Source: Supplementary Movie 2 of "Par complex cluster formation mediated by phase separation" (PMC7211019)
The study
The authors ask how the cell polarity proteins Par3, Par6 and aPKC become locally concentrated in cells. They work with Drosophila neuroblasts, purified proteins and cultured mammalian COS7 cells made to express tagged versions of these proteins.

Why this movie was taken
It is a photobleaching (FRAP) test in a living COS7 cell. The cell expresses GFP-Par3N, a truncated Par3 containing its N-terminal domain and three PDZ domains, together with Flag-tagged Par6β. Green is GFP-Par3N; Flag-Par6β is not visible. Bright green spots in the cytoplasm are what the paper calls puncta. GFP in a chosen punctum about 1 µm across is bleached with a 488-nm laser on a confocal microscope; which spot is bleached is not stated in the text. There is a single panel. The printed clock, read as h:min:s, runs from 0 to 1 min 28 s (102 frames, just under 1 s apart on average). The paper's graphs count time from the bleach pulse, but the movie clock may not. No scale bar is visible.

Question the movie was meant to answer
After GFP-Par3N in a punctum is bleached, what happens to its green signal over time, and how does it compare with the unbleached spots?

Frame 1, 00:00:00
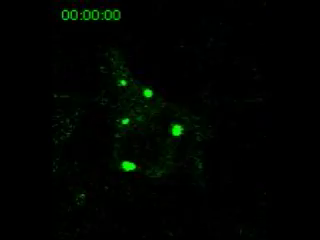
This COS7 cell has gathered much of its GFP-Par3N into a few dense cytoplasmic puncta: five bright spots of differing size stand out from a faint diffuse pool that fills the cell body and a tapering extension. A darker area bordered by the lower puncta is probably the nucleus, which would exclude the protein.

From other work, the Par3 N-terminal domain self-associates into oligomers, and its PDZ domains bind partners, including the C-terminal tail of Par6. Many such weak contacts could crosslink the two proteins into a concentrated assembly. Par6β is unlabelled here, so its presence in these puncta cannot be seen. In polarized cells, similar clustering helps concentrate Par3, Par6 and aPKC at one cortical region.

Most puncta are compact and rounded, as a liquid-like condensate would be, but at this size a solid aggregate could look the same. The lowest one is elongated, perhaps two puncta touching or merging. Bleaching tests the difference: if molecules exchange with the cytoplasm, unbleached GFP-Par3N should refill the punctum; if they are locked in, it should stay dark. At clock zero no punctum is obviously dark, so the bleach probably has not happened yet, and the spots give a baseline.

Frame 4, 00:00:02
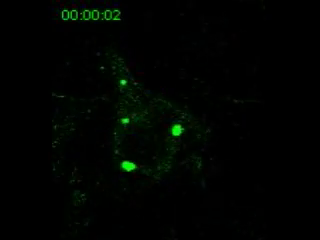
The GFP-Par3N in one punctum has just been bleached: the rounded punctum at the cell edge, near the base of the tapering extension, holds steady through clock 1 s and is down to about cytoplasmic level at 2 s. The laser destroys the GFP fluorophore, so the Par3N molecules and the condensed structure are probably still there, now unseen. Dispersal of the punctum is a less likely reading, because the loss is abrupt and confined to one spot while the other four keep their brightness and positions.

This sets the bleach at about 2 s on the movie clock and supports the earlier guess that clock zero was baseline. Nearly all the local signal is gone, so any that returns must come mostly from GFP-Par3N arriving from outside. The faint cytoplasmic pool remains as a possible source, and the four intact puncta serve as controls for general fading. No refilling is evident yet, so whether the molecules exchange is still open.

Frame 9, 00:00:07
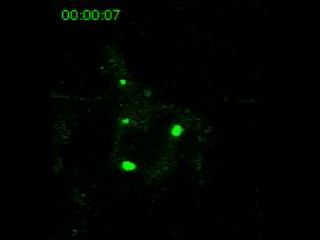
Fluorescent GFP-Par3N is starting to reappear in the bleached punctum, probably because unbleached molecules from the cytoplasm are binding there as bleached ones leave. A trace is visible at about 3 s, and from 4 s a faint rounded patch persists just above the cytoplasmic level, still far dimmer than the intact puncta at 7 s. It returns at the same place as a compact spot, which supports the earlier reading that the laser erased the fluorescence but left the assembly, with its binding sites, in place.

A return within seconds argues against a fully locked aggregate, but this small gain is weak evidence so far. Some GFP can recover from a reversible dark state, and unbleached protein above or below the focal plane could mix in. The patch is too faint to tell whether it fills from the rim inward. The other four puncta hold roughly steady, so general fading is not masking much recovery.

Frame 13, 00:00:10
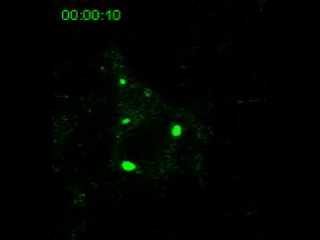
The bleached punctum is regaining fluorescent GFP-Par3N only slowly: its patch is perhaps slightly clearer at 9 and 10 s than at 7 to 8 s, but the gain barely exceeds the frame-to-frame flicker. About 8 s after the bleach it is still far dimmer than any intact punctum.

That slowness is informative. A freely diffusing protein of this size should cross about 1 µm of cytoplasm in roughly a second or less, so diffusion up to the punctum alone probably does not set the pace. More likely, bleached molecules are held by several weak contacts at once and vacate sites slowly, or the dilute cytoplasmic pool supplies too few bright molecules to refill such a dense assembly quickly. The movie cannot separate these.

The patch looks uneven, with a darker middle at 10 s, as filling from the rim would give, but the pattern changes between frames and is too faint to trust. The four unbleached puncta show no sustained loss.

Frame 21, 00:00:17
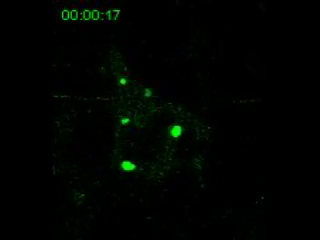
The bleached punctum has kept accumulating fluorescent GFP-Par3N: it flickers from 10 to 16 s with a shallow upward trend, and at 17 s is a clearer, more continuous patch holding roughly a third of its pre-bleach signal, still well below the intact puncta. A gain still building some 15 s after the bleach favours exchange of molecules over recovery of GFP from a short-lived dark state, which would mostly be finished within the first seconds.

Single frames between 10 and 16 s can show a darker middle, but averaged over these seconds the centre is as bright as the rim. The new molecules therefore do not visibly stop at the surface; either they mix inward within seconds, or light from above and below the focal plane hides an unfilled core in so small a structure.

The four unbleached puncta keep their brightness and places, the nearest one included, so none is visibly drained to supply the recovery. The incoming protein probably comes through the dilute cytoplasmic pool, although a small loss from such bright puncta would go unseen.

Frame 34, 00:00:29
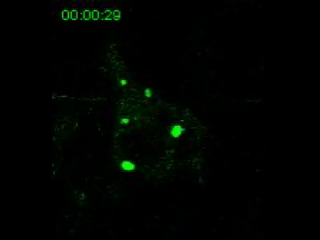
The bleached punctum takes up fluorescent GFP-Par3N steadily over these 12 s, the clearest gain so far: by 29 s, about 27 s after the bleach, it has regained roughly half of its pre-bleach signal, against about a third at 17 s. It is still below the two large puncta. At least half of the Par3N here has therefore probably exchanged, more than a locked aggregate would allow. A ring with a darker middle shows at 27 s, but it is a brief pattern; averaged over the neighbouring frames the centre is about as bright as the rim or brighter, so surface-first filling is not established.

The nearest small punctum now looks slightly smaller and dimmer, and the one beside the presumed nucleus perhaps dimmer too. Imaging fade, focus drift or loss of protein to the shared cytoplasmic pool could each explain this. From about 20 s a faint nub recurs beside one of the two large puncta, whose bright area becomes slightly larger. It may be a tiny cluster docking, or one drifting into focus, with no fusion evident. The other large punctum looks steady, but saturation would hide small losses.

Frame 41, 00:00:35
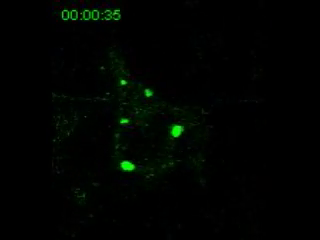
The bleached punctum is still gaining fluorescent GFP-Par3N: from about half of its pre-bleach signal at 29 s it reaches roughly six-tenths by 35 s, with most of the step near 30 to 31 s. Its distribution changes too. The two-lobed patch with a darker middle at 29 s gives way to a more continuous one from about 31 s, and the centre gains relative to the rim. This fits bright molecules occupying the interior, so the interior is probably not a sealed, solid core. Still, the outline keeps flickering, so an inward order of filling remains a guess.

Some 33 s after the bleach, the punctum is at least as bright as the small unbleached puncta but not the two large ones. That match overstates recovery, because it was brighter than the small puncta before the bleach, and the small punctum beside the presumed nucleus has become thinner and dimmer, through fading, focus drift or real loss of protein.

The faint nub stays against its large neighbour as a dim shoulder. If it is a docked cluster, it has not visibly fused within these seconds.

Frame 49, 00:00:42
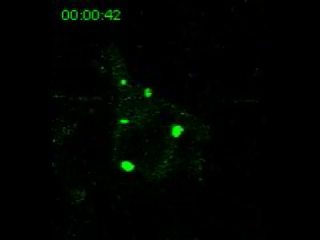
The bleached punctum still gains fluorescent GFP-Par3N, but more slowly: from 35 to 42 s it climbs only from about six-tenths towards two-thirds of its pre-bleach signal, a drift barely larger than the flicker, and it remains dimmer than the two large puncta. Slowing is expected as bright molecules increasingly leave as well as arrive, and imaging fade may hide part of the gain. Seven seconds is too short to call a plateau, or to infer a fraction of Par3N that never exchanges.

Its interior now stays filled more consistently, especially from 38 to 41 s. That modestly supports bright molecules having reached the centre. The dark notch at 42 s opens from one side in a single frame, so it is probably noise rather than a returning unfilled core.

The dim shoulder on one large punctum has brightened slightly but keeps its own outline, so any fusion is slower than tens of seconds. The lowest punctum, elongated at the start, now looks a little less so with no loss of area. A viscous droplet could relax this way, but a turn or focus shift would look the same. The unbleached puncta show no sustained further loss.

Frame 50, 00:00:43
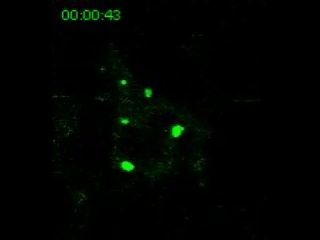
The bleached punctum shows no real change in its GFP-Par3N over this second: about 41 s after the bleach it is about as bright as before and still dimmer than the two large puncta. The side notch seen at 42 s has closed by 43 s, leaving signal across the middle. Protein exchanging this slowly would hardly refill a gap in one second, so this supports the earlier reading that the notch was noise, and bright molecules probably still occupy the interior.

The small punctum beside the presumed nucleus looks a little dimmer and the cytoplasmic haze fainter, but both are within the usual flicker and do not show Par3N leaving either pool. The large puncta and the dim shoulder on one of them are unchanged. Whether recovery is levelling off or still creeping upward remains open.

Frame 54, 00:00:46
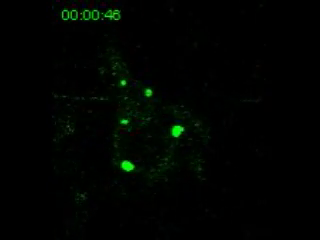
The bleached punctum keeps its regained GFP-Par3N without a clear further gain: about 44 s after the bleach its brightness stays within the flicker, still below the two large puncta. Signal continues to span its middle, so bright molecules probably remain in the interior. It looks rounder at 46 s than at 43 s, but its outline varies from frame to frame at this signal level, so this is not evidence of a droplet relaxing under surface tension.

The punctum also shows no steady enlargement. That fits incoming bright molecules replacing departing bleached ones better than new protein piling onto an unchanging bleached core, although modest growth would be hard to detect at this size.

The unbleached puncta show no sustained change, and the dim shoulder still sits against its large neighbour. Three seconds is short for such slow exchange, so a plateau and a continuing slow rise both remain possible.

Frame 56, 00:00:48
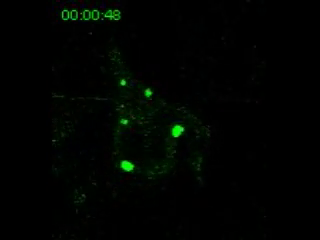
The bleached punctum holds its regained GFP-Par3N with no clear net gain: about 46 s after the bleach its total signal is within the flicker and still below the two large puncta. What shifts is the distribution inside it. The middle, slightly dimmer than the upper and lower parts at 46 s, is among the brightest parts at 48 s, while the upper edge is faint. Exchange this slow could hardly rearrange the protein in two seconds, so the pattern is probably noise. Even so, a centre as bright as the rim is not what a sealed, unexchanging core would give, which modestly supports bright molecules having reached the interior. Light from above and below the focal plane could also fill the centre of so small a structure.

The unbleached puncta keep their places without sustained loss, and the dim shoulder stays unmerged beside its large neighbour. Whether recovery has levelled off is still undecided.

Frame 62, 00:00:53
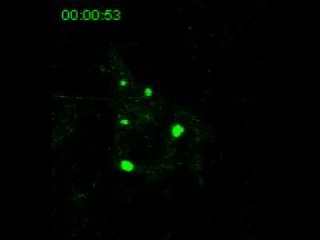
The bleached punctum is still slowly gaining fluorescent GFP-Par3N: by 53 s, about 51 s after the bleach, it holds roughly seven-tenths to three-quarters of its pre-bleach signal, against about six-tenths at 35 s. The rise is hard to see between neighbouring frames, but it accumulates over these 18 s while none of the unbleached puncta brightens to match. It is slower than before: the 12 s from 17 to 29 s brought a larger gain. That would follow if the bright fraction inside is nearing that of the exchangeable pool, with bright molecules now leaving almost as fast as they arrive. A fraction of Par3N held too tightly to exchange, or imaging fade, could add to the slowing.

Signal spans the punctum fairly evenly at 53 s, with no lasting dark core, in keeping with bright molecules reaching the interior. Its rounder outline is within the usual variation.

The unbleached puncta stay in place without sustained loss; the thin one beside the presumed nucleus only flickers. The dim shoulder remains unmerged.

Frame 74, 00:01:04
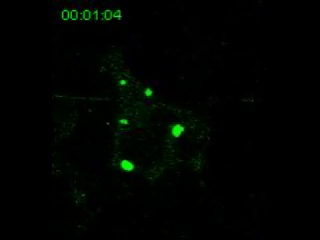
The bleached punctum has kept its regained GFP-Par3N over another 11 s without a measurable net gain: about 62 s after the bleach it still holds about three-quarters or slightly less of its pre-bleach signal, and its changes in outline and brightness are no larger than those between neighbouring frames. After the slow rise up to 53 s, this is the first long stretch with no upward trend, so net recovery has slowed further, though a gain of a few percent would be hidden.

Incomplete recovery need not mean that part of the Par3N is locked in place. The large puncta are not a fair endpoint, since they hold more protein and are saturated; the punctum's own pre-bleach level is the better reference. The dilute pool may also have few bright molecules to offer if most GFP-Par3N sits in puncta that release it slowly.

Signal remains through the middle, including at 64 s, with no dark core returning. The unbleached puncta show no sustained loss, and the dim shoulder, somewhat brighter than at 42 s, remains unmerged.

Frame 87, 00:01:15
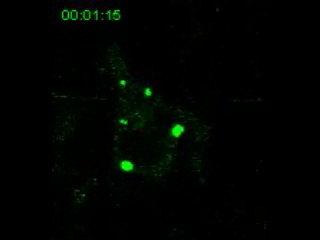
The bleached punctum holds its regained GFP-Par3N with no net gain over these 11 s: about 73 s after the bleach it stays near three-quarters of its pre-bleach signal, dimmer than the two large puncta, and its slightly narrower outline at 75 s is within the usual flicker. With some 22 s now passed since 53 s without a rise, the faster part of the exchange is probably over.

The unbleached small puncta limit how far that can be read. The one beside the presumed nucleus thins and weakens further, to roughly seven-tenths of its starting signal, and at 75 s breaks into two faint specks, too briefly to call fission or dissolution. If imaging fade is the cause, the same fade in the bleached punctum could hide continuing slow arrival of bright molecules. If instead that punctum is losing protein or drifting out of focus, the levelling is more likely real.

The large puncta stay put, and the dim shoulder remains distinct, with no fusion. The lowest punctum looks slightly rounder than a minute earlier, at unchanged area.

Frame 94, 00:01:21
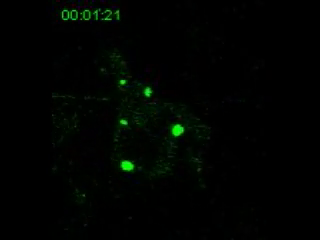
The bleached punctum edges upward again: from 75 to 81 s its GFP-Par3N rises by several percent of the pre-bleach level, reaching roughly three-quarters to four-fifths of it about 79 s after the bleach. Slow exchange may therefore still be adding bright molecules after the level stretch. However, the punctum beside the presumed nucleus brightens over the same seconds, so a small focus shift could contribute. The ragged side notch at 81 s resembles earlier brief gaps, and signal still spans the middle.

That small punctum appears as one short body again by 81 s, after looking split or uneven from 75 s. A real fission followed by refusion is unlikely; few detected photons probably made one thin assembly look divided. Its recovery from the low point at 75 s also argues against continued loss of Par3N from it.

The large punctum with the dim shoulder has a more rounded outline from about 79 to 81 s, and the shoulder stands out less than at 76 s. A docked cluster could be slowly merging, but a slight focus shift or flicker would look the same, so fusion is not established. The lowest punctum is also rounder than before.

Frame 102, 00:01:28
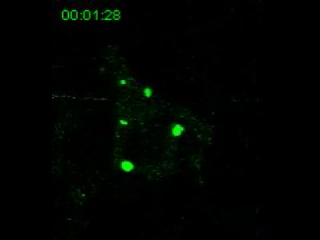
The bleached punctum ends the movie with about four-fifths of its pre-bleach GFP-Par3N signal: over these 7 s it gains little more, and about 86 s after the bleach it remains dimmer than the two large puncta. The side notch at 81 s is gone by 82 s and the punctum is a filled oval at 88 s, so that notch was probably noise too.

Taken as a whole, recovery began within seconds, passed half of the pre-bleach level some 25 to 30 s after the bleach, and then slowed without clearly stopping. Most of the Par3N in this punctum therefore probably exchanges with the cytoplasm, more as in a viscous condensate than a locked aggregate. A non-exchanging fraction cannot be measured reliably, because fading and display saturation distort the comparison and the curve may not have finished.

The shoulder beside its large neighbour stands out again from about 85 s, which weakens the earlier hint of merging; no fusion is completed in this movie. The lowest punctum has become rounder than at the start at constant area, as slow relaxation or a turn in the focal plane would give. The two small unbleached puncta only flicker, though both look weaker than at the start.

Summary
This COS7 cell concentrates GFP-Par3N into five cytoplasmic puncta above a faint diffuse pool. From other work, Par3 self-association (PMC5583741) and weak PDZ binding to the Par6 tail (PMC9352551) could crosslink Par3 and Par6 into such assemblies, but Par6β is unseen here. At about 2 s, the laser bleached the rounded punctum at the cell edge to cytoplasmic level, while the others stayed bright. The assembly itself probably remained, because fluorescence returned as a compact spot in the same place from 3–4 s. Signal regained roughly a third of its pre-bleach level by 17 s, half by about 29 s, six-tenths by 35 s and seven-tenths to three-quarters by 53 s. It then held level to 75 s and ended near four-fifths. Unbleached molecules probably arrived through the dilute pool and replaced bleached ones. Recovery took far longer than diffusion across 1 µm should. From other work, supply from the dilute phase, mixing inside, or resistance at the interface can each limit such exchange (PMC11424094); this movie cannot separate them. One large punctum gained a dim shoulder, and the small unbleached puncta weakened modestly.

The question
The bleached punctum regains most of its GFP-Par3N signal, but not visibly all: recovery begins within seconds, passes half of the pre-bleach level some 25–30 s after the bleach, and keeps rising more slowly to about four-fifths. The frames at 0, 17, 29, 53 and 88 s show this; at 88 s the punctum is a filled oval, still dimmer than at 0 s and than the two large puncta. The unbleached puncta show no such drop and return: the large ones stay bright, and the small ones fade by roughly a tenth to a fifth. The movie answers clearly that signal returns and approximately how much. It supports exchange of most of the Par3N, but display saturation, fading, an unfinished curve and a single bleached punctum prevent a precise mobile fraction or half-time.

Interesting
First, the recovering punctum looked ring-like at 27 s, as surface-first binding would give. However, averaged over neighbouring frames the centre was never clearly darker than the rim, so the ring was probably flicker. Inward mixing may be quick compared with arrival, but blur could hide a core in so small a spot. Confidence is low. Half-bleaching larger puncta would measure internal mixing directly.

Second, a shoulder beside one large punctum recurred from about 20 s and brightened until about a minute without clear fusion, while the elongated lowest punctum grew rounder, its length-to-width ratio falling from about 1.6 to 1.3 at constant area. Contact may not guarantee quick merging, and relaxation may take a minute or more, as in a viscous condensate. In another movie of this paper, small Par3N/Par6β puncta do merge into larger ones. The shape changes are moderately certain; their cause is not, because a turn or focus drift could mimic both. Longer three-dimensional imaging of contacting puncta would test this.

Third, the small unbleached puncta weakened, most clearly the one beside the presumed nucleus, while neither large one did. Protein could be moving from small to large assemblies, but fading or focus drift, hidden by saturation in the large ones, is likelier. Confidence is low. Unsaturated volume imaging of unbleached cells, with a stable fluorescent reference, would distinguish them.

